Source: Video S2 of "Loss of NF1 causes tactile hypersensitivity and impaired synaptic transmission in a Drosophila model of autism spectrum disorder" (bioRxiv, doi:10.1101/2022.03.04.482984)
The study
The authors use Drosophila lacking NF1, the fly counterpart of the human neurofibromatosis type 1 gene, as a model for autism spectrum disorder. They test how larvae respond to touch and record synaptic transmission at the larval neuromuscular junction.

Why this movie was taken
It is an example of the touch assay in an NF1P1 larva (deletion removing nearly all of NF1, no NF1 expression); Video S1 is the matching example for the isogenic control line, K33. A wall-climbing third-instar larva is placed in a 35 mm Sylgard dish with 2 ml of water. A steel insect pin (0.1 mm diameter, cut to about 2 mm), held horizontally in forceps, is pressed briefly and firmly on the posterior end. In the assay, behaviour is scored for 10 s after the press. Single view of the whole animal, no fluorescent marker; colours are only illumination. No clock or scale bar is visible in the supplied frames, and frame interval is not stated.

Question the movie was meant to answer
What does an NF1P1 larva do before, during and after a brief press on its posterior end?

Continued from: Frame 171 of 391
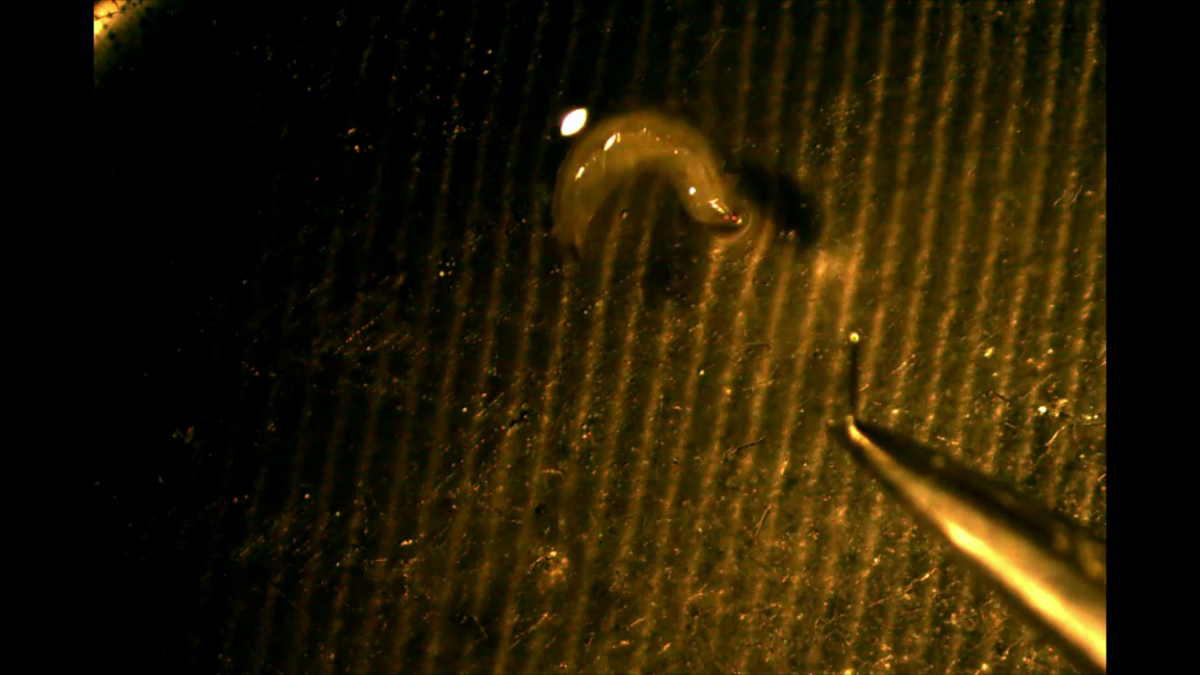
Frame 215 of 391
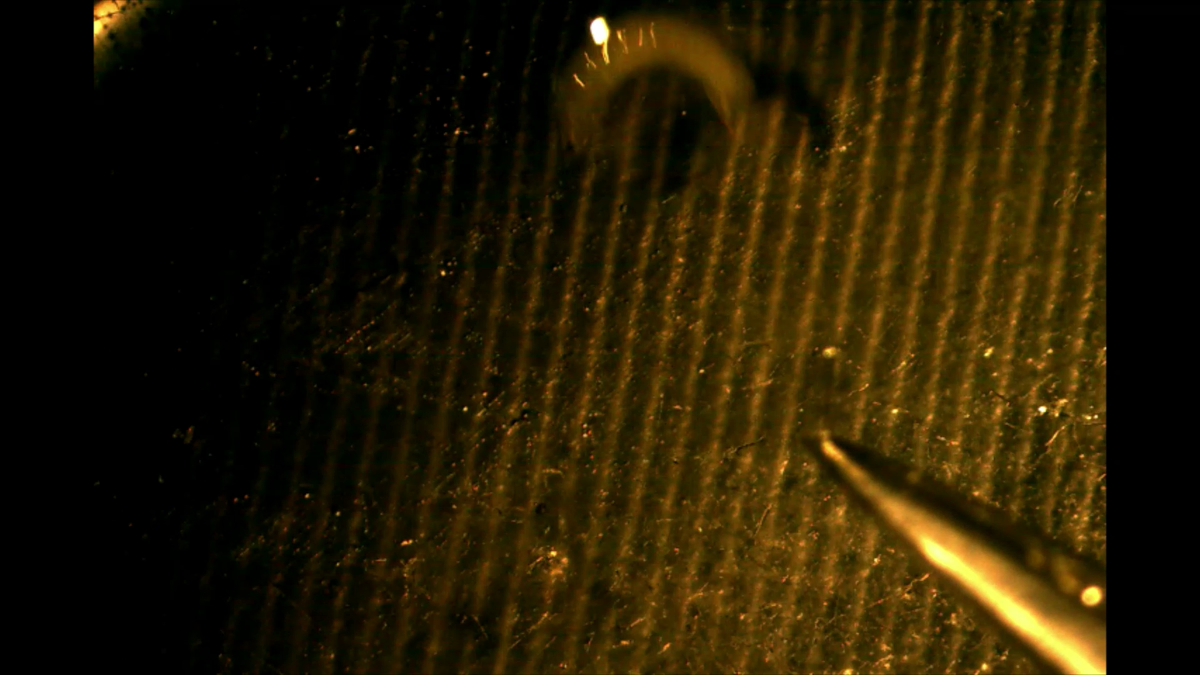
The larva starts a second roll in the same direction while its rear uncurls and then recurls, so its motor response continues well clear of the pin. The spiracles pass from the top to the convex side of the tail, then beneath it, and are reaching the concave side by the end. The mouthparts come up into view midway, when the belly faces up. This is about three quarters of a second turn.

The rear first swings farther outward until it is almost straight while the front stays bent, pauses, then folds back inward and restores an even, deep C as the animal turns belly-up and onward. The release by the rear is thus a phase within continuing rolling, and rear muscles probably relaxed and were then recruited again as they entered the inner curve. The light rings around the tail fade in the meantime, so surface tension may have held the tail out only while the spiracles were up.

The animal shifts away from the forceps by about 1.4 body widths, convex side leading, slowly at first and then faster. The body blurs over a sharp floor, so drift may contribute to the travel, but the repeated turning is the larva's own. No crawling wave appears.

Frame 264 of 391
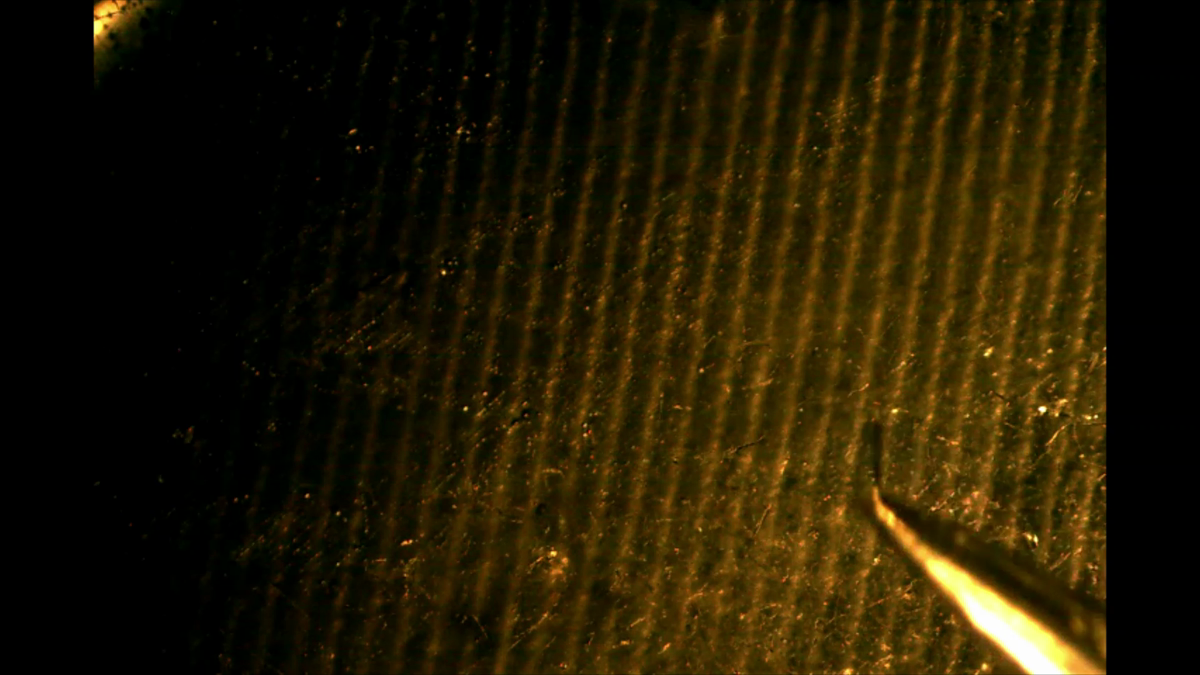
The larva completes a second full roll and its sideways travel carries it out of view. The spiracles sit on the concave side of the tail at first, then pass over the top and face up again, about 60 frames after they last did so. The C first narrows slightly. Then, as in the first turn, the tail swings outward just as the spiracles come up, so the rear opens while the front is leaving the field. The arch goes first and the two ends follow, moving by more than one and a half body widths past stationary dish marks in about 33 frames, roughly half again as fast as in the last interval.

The repeat of the same sequence shows a rhythmic motor program still running long after the press. In rolling driven by nociceptors, muscle groups are recruited in order around the body and reach peak activity in the inner curve (PMC13615696); that is probably what turns this animal, though muscle activity is not reported here. Momentum or drifting water may add to the travel. The pin stays far away and is withdrawn further only after the larva has gone, so renewed touch is not the cause.

The empty field does not show that the response has ended.

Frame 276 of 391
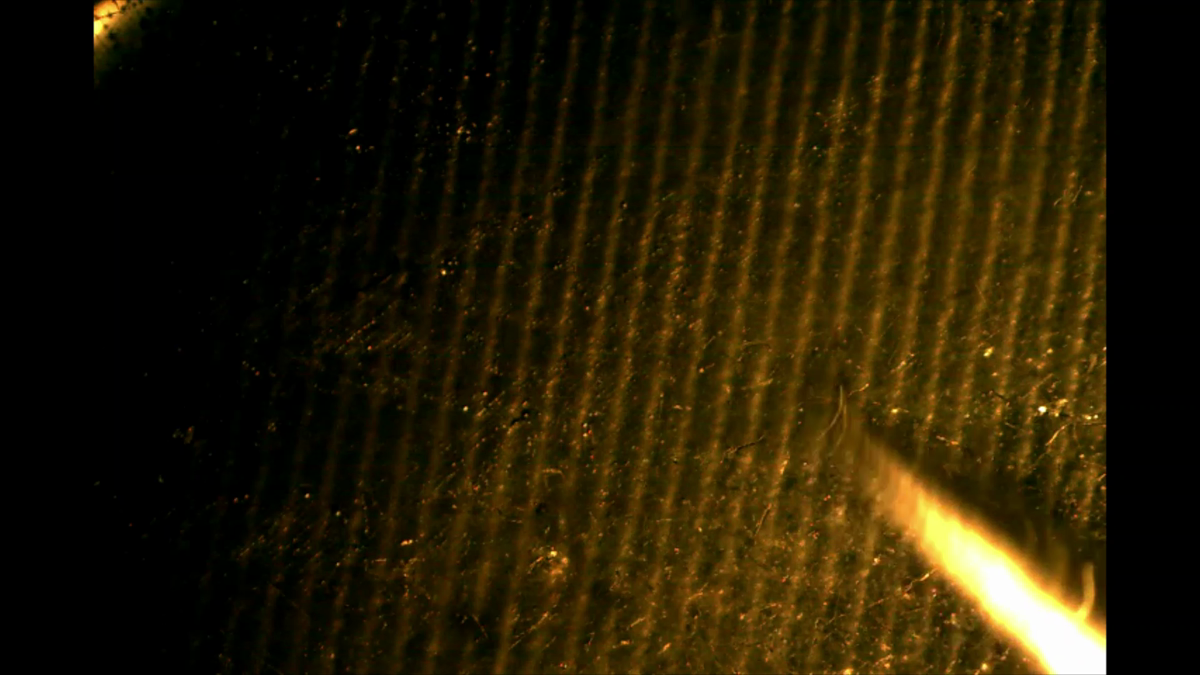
The larva's response cannot be followed here: no part of its body re-enters the field, so neither a continuing curl nor recovery to crawling can be judged. The dish marks stay still, so the dish has not been moved to bring the animal back.

The pin and forceps shift back and forth and edge further into the field, blurring at the end, but meet no larva, so no second press is seen. Curved glints beside the forceps suggest they are disturbing the water surface. In other larvae, chordotonal neurons sense vibration, so stirred water could weakly stimulate the unseen animal or carry it along; that is a guess. If the larva reappears, its movement may therefore no longer reflect the original press alone. Its absence says nothing about how long NF1-null nerve cord circuits keep driving the muscles.

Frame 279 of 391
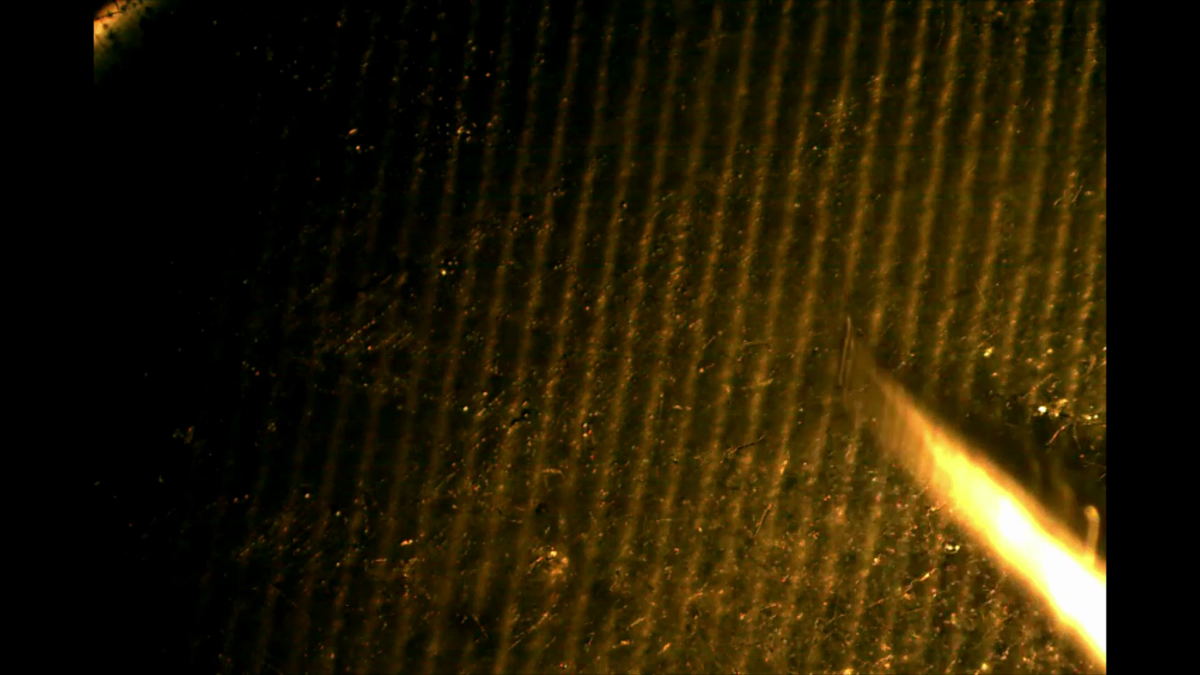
The larva is still out of view, so this brief interval adds nothing about whether its muscles are still holding the C or it has resumed crawling. No part of the body wall, and no shadow that can be assigned to the animal, appears over the dish floor, whose marks stay fixed.

The only change is in the forceps, which stay still and then shift abruptly in the last frame without meeting any tissue, so no second touch to the sensory neurons is seen. The experimenter may be preparing to retrieve or follow the animal, but that is a guess. Such a quick move could stir the water and reach the unseen larva as a weak mechanical cue or a passive push, so the caution about interpreting any later movement still applies. How long the response of this NF1-null animal lasts remains unknown from these frames.

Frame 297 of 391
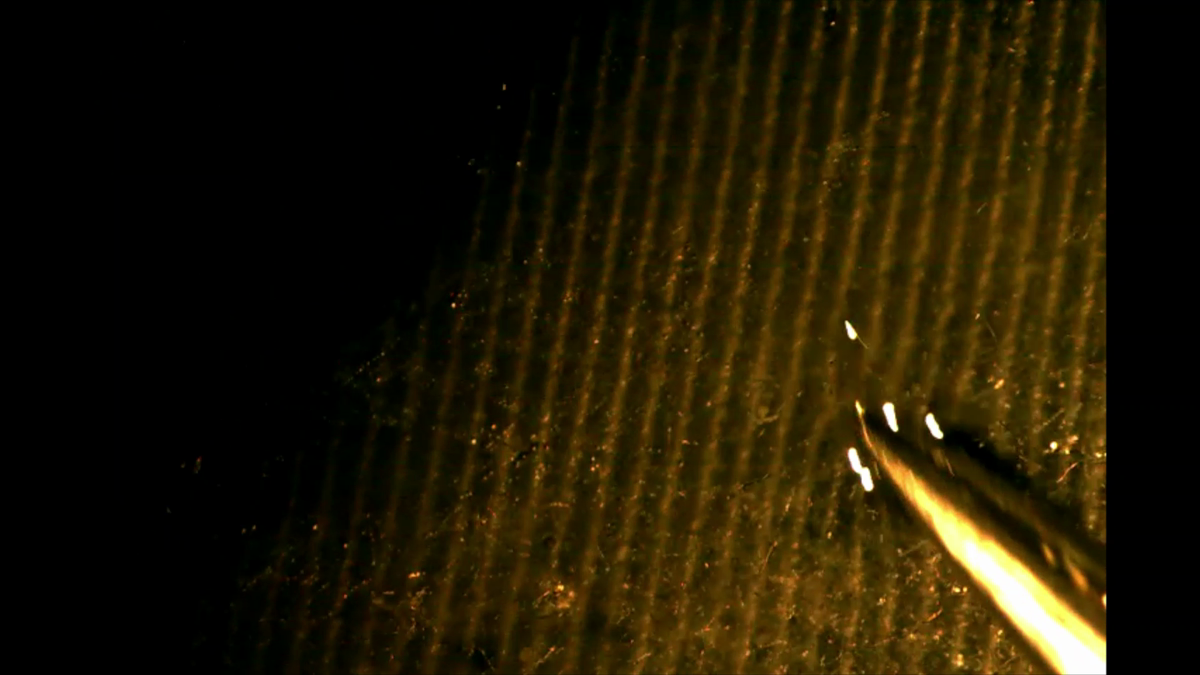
The larva still cannot be seen, so its muscle and nerve cord activity cannot be judged. No body outline or tracheae appear over the lit floor. However, darkness now spreads across the side opposite the forceps, probably because the lamp is being blocked or moved, so an animal lying there could be hidden.

What does change is the animal's surroundings. The forceps tip and pin settle with sharp glints around them, probably menisci where they break the water surface, then draw back slightly without touching any tissue. The floor marks, stable at first, streak and then shift together by a small amount, so the dish has probably been nudged, perhaps to bring the larva back. An unseen larva could be carried by this, and in other larvae such vibration excites chordotonal neurons. Its position or movement on reappearance could therefore reflect handling as well as the original press.

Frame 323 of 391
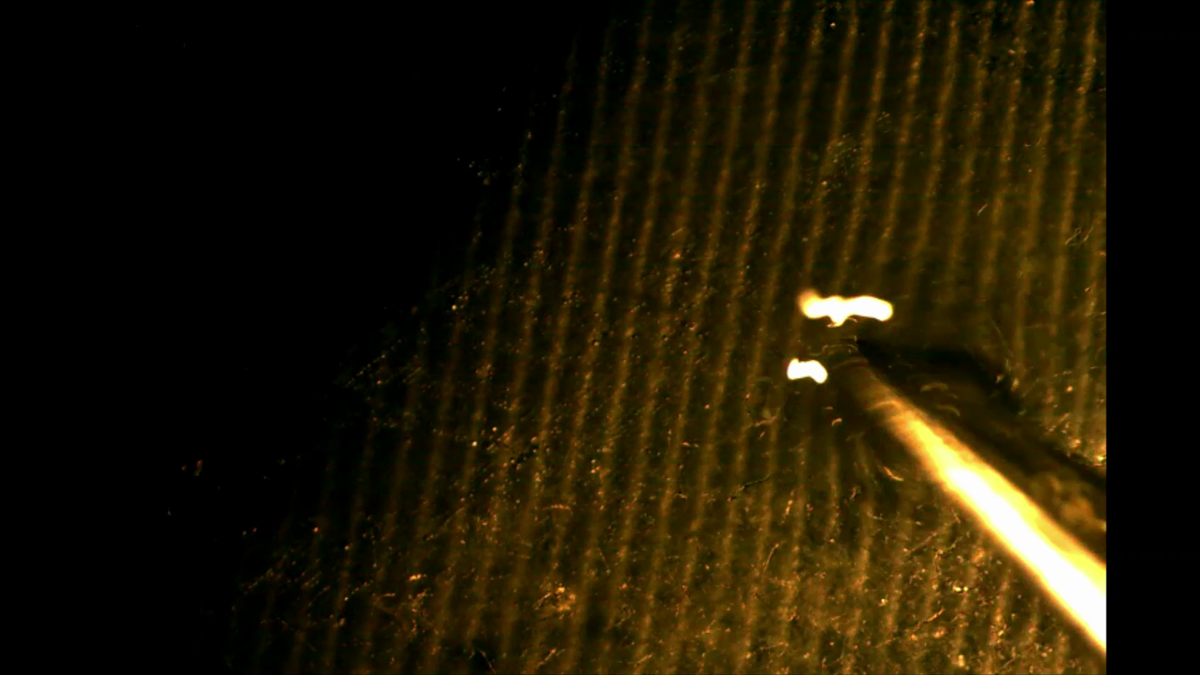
The larva remains out of view, so these frames cannot show whether its nerve cord is still driving the C-shaped bend or whether crawling has resumed. No segmented body wall, tracheae or spiracles appear over the lit floor. The large bright patch by the forceps changes shape and splits too freely to be an animal and is probably a reflection from the water surface. An animal in the unlit region could still be missed.

The forceps arms seem to part and then come back together, and the pin changes position between them, so the experimenter may be releasing or regripping it. None of this touches visible tissue, so no second press to the body-wall sensory neurons is seen. The floor marks hold still, so the dish nudge has stopped, but the changing surface glints suggest the water is still being disturbed. The duration of this NF1-null larva's response therefore remains unresolved.

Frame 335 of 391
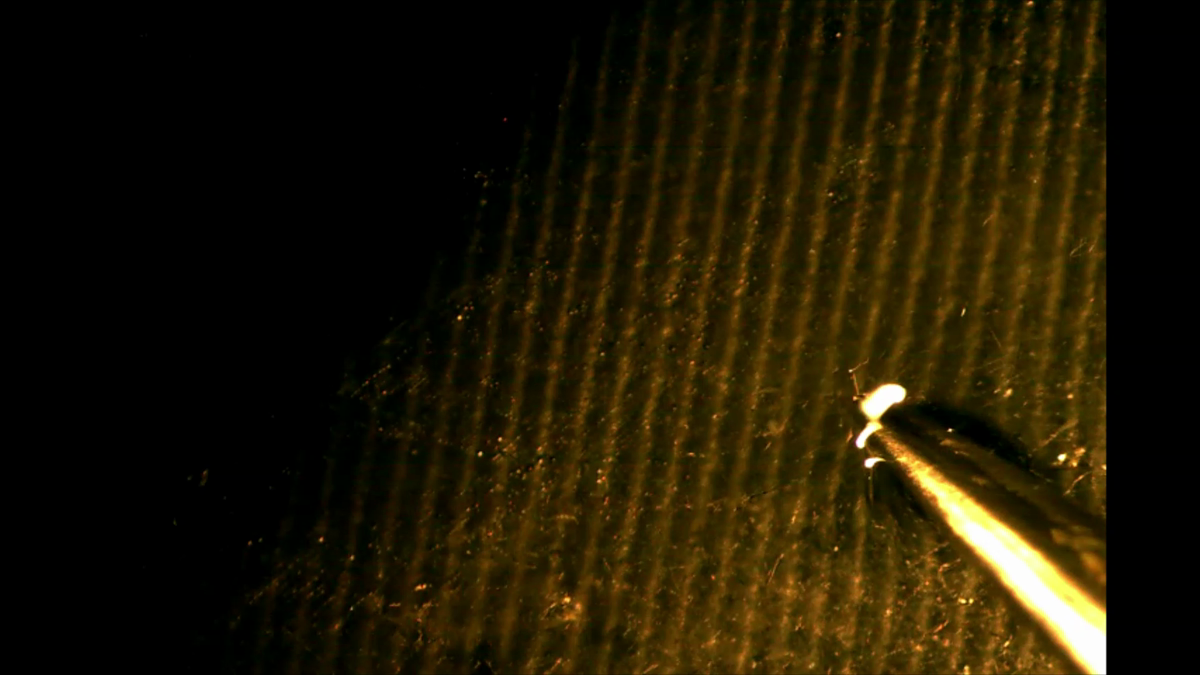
The larva is still out of view, so these frames cannot tell us whether its longitudinal muscles are holding the C, relaxing or driving crawling. No body wall, tracheae or spiracles appear over the lit floor, although an animal in the unlit region could still be missed.

The experimenter's forceps draw back a little and then almost stop, touching no visible tissue, so there is no evidence of renewed input to the body-wall touch neurons. The bright patches at the tip shrink, nearly vanish and reform as the forceps move, which supports reading them as reflections from the water surface rather than part of the animal. The floor marks barely move, so the dish is not being carried to a new position. By the end the forceps and surface glints have nearly settled, so visible handling is lessening, but how long this NF1-null larva's response lasts remains unknown.

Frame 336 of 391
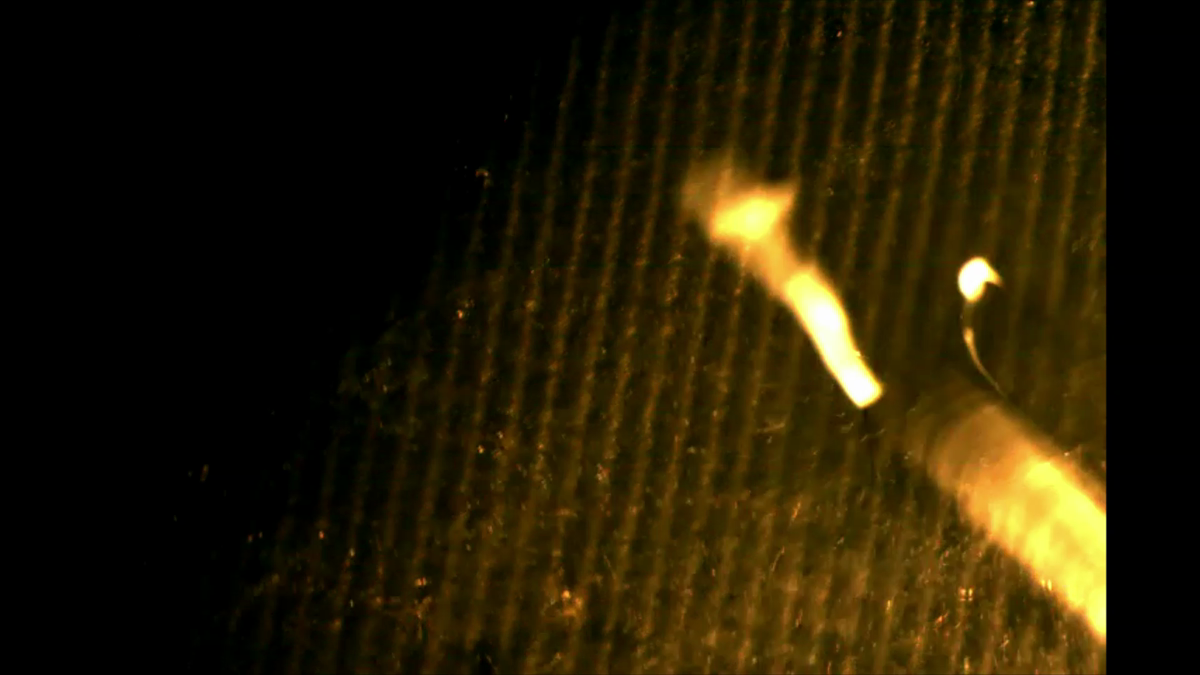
The larva is still not identifiable, so whether it is still rolling in its C or has relaxed cannot be judged. The new elongated bright shape ahead of the forceps is probably not the animal. It appears from one captured picture to the next as the forceps jerk back and blur, and it shows no segments, tracheae or spiracles. Together with the separate curved glint, it fits lamp light reflected from a water surface deformed as the forceps pull away, perhaps as a meniscus breaks.

The floor marks shift together by only a small fraction of a body width, so the dish has been nudged slightly or is seen through a changed water surface. No tissue is seen being touched, so there is no second press. The visible handling that seemed to be lessening has resumed. In other larvae, chordotonal neurons detect vibration, so a sudden surface disturbance could reach the unseen animal as a weak stimulus or a passive push. That is a guess, and it says nothing about the effect of NF1 loss.

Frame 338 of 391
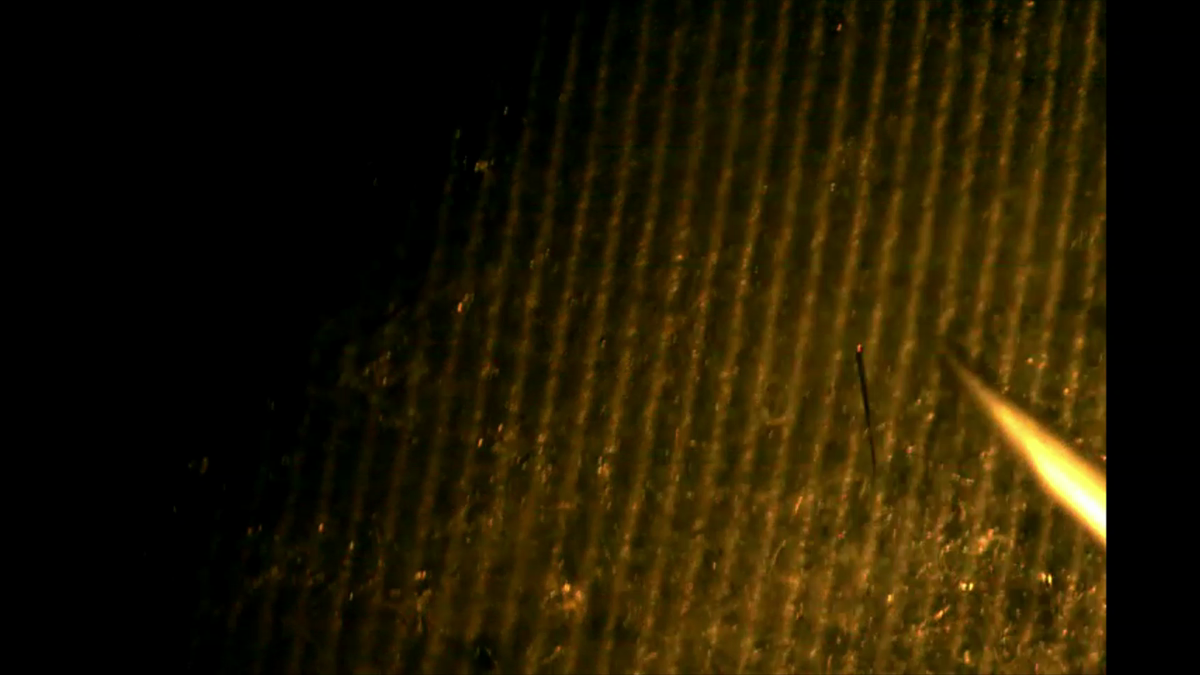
The larva is still out of view, so whether its nerve cord keeps driving the C-shaped bend and roll or has returned to crawling remains unknown. The elongated bright shape vanishes between two captured pictures, too abruptly for an animal to have crawled or rolled away. This supports reading it as lamp light on a deformed water surface. The floor it covered now shows no body wall, tracheae or spiracles, although the unlit region could still hide the larva.

A thin dark rod, probably the pin, now lies apart from the narrowed forceps tip. Its faint lower part was already in the same place beneath the glare, so the pin was probably released before this interval. With the pin no longer gripped, the forceps cannot repeat the same press on the tail neurons as they stand, which suggests that stimulation is over. The floor marks slip back by about a tenth of a body width as the forceps leave, so the dish or water surface is still settling. None of this bears on the effect of NF1 loss.

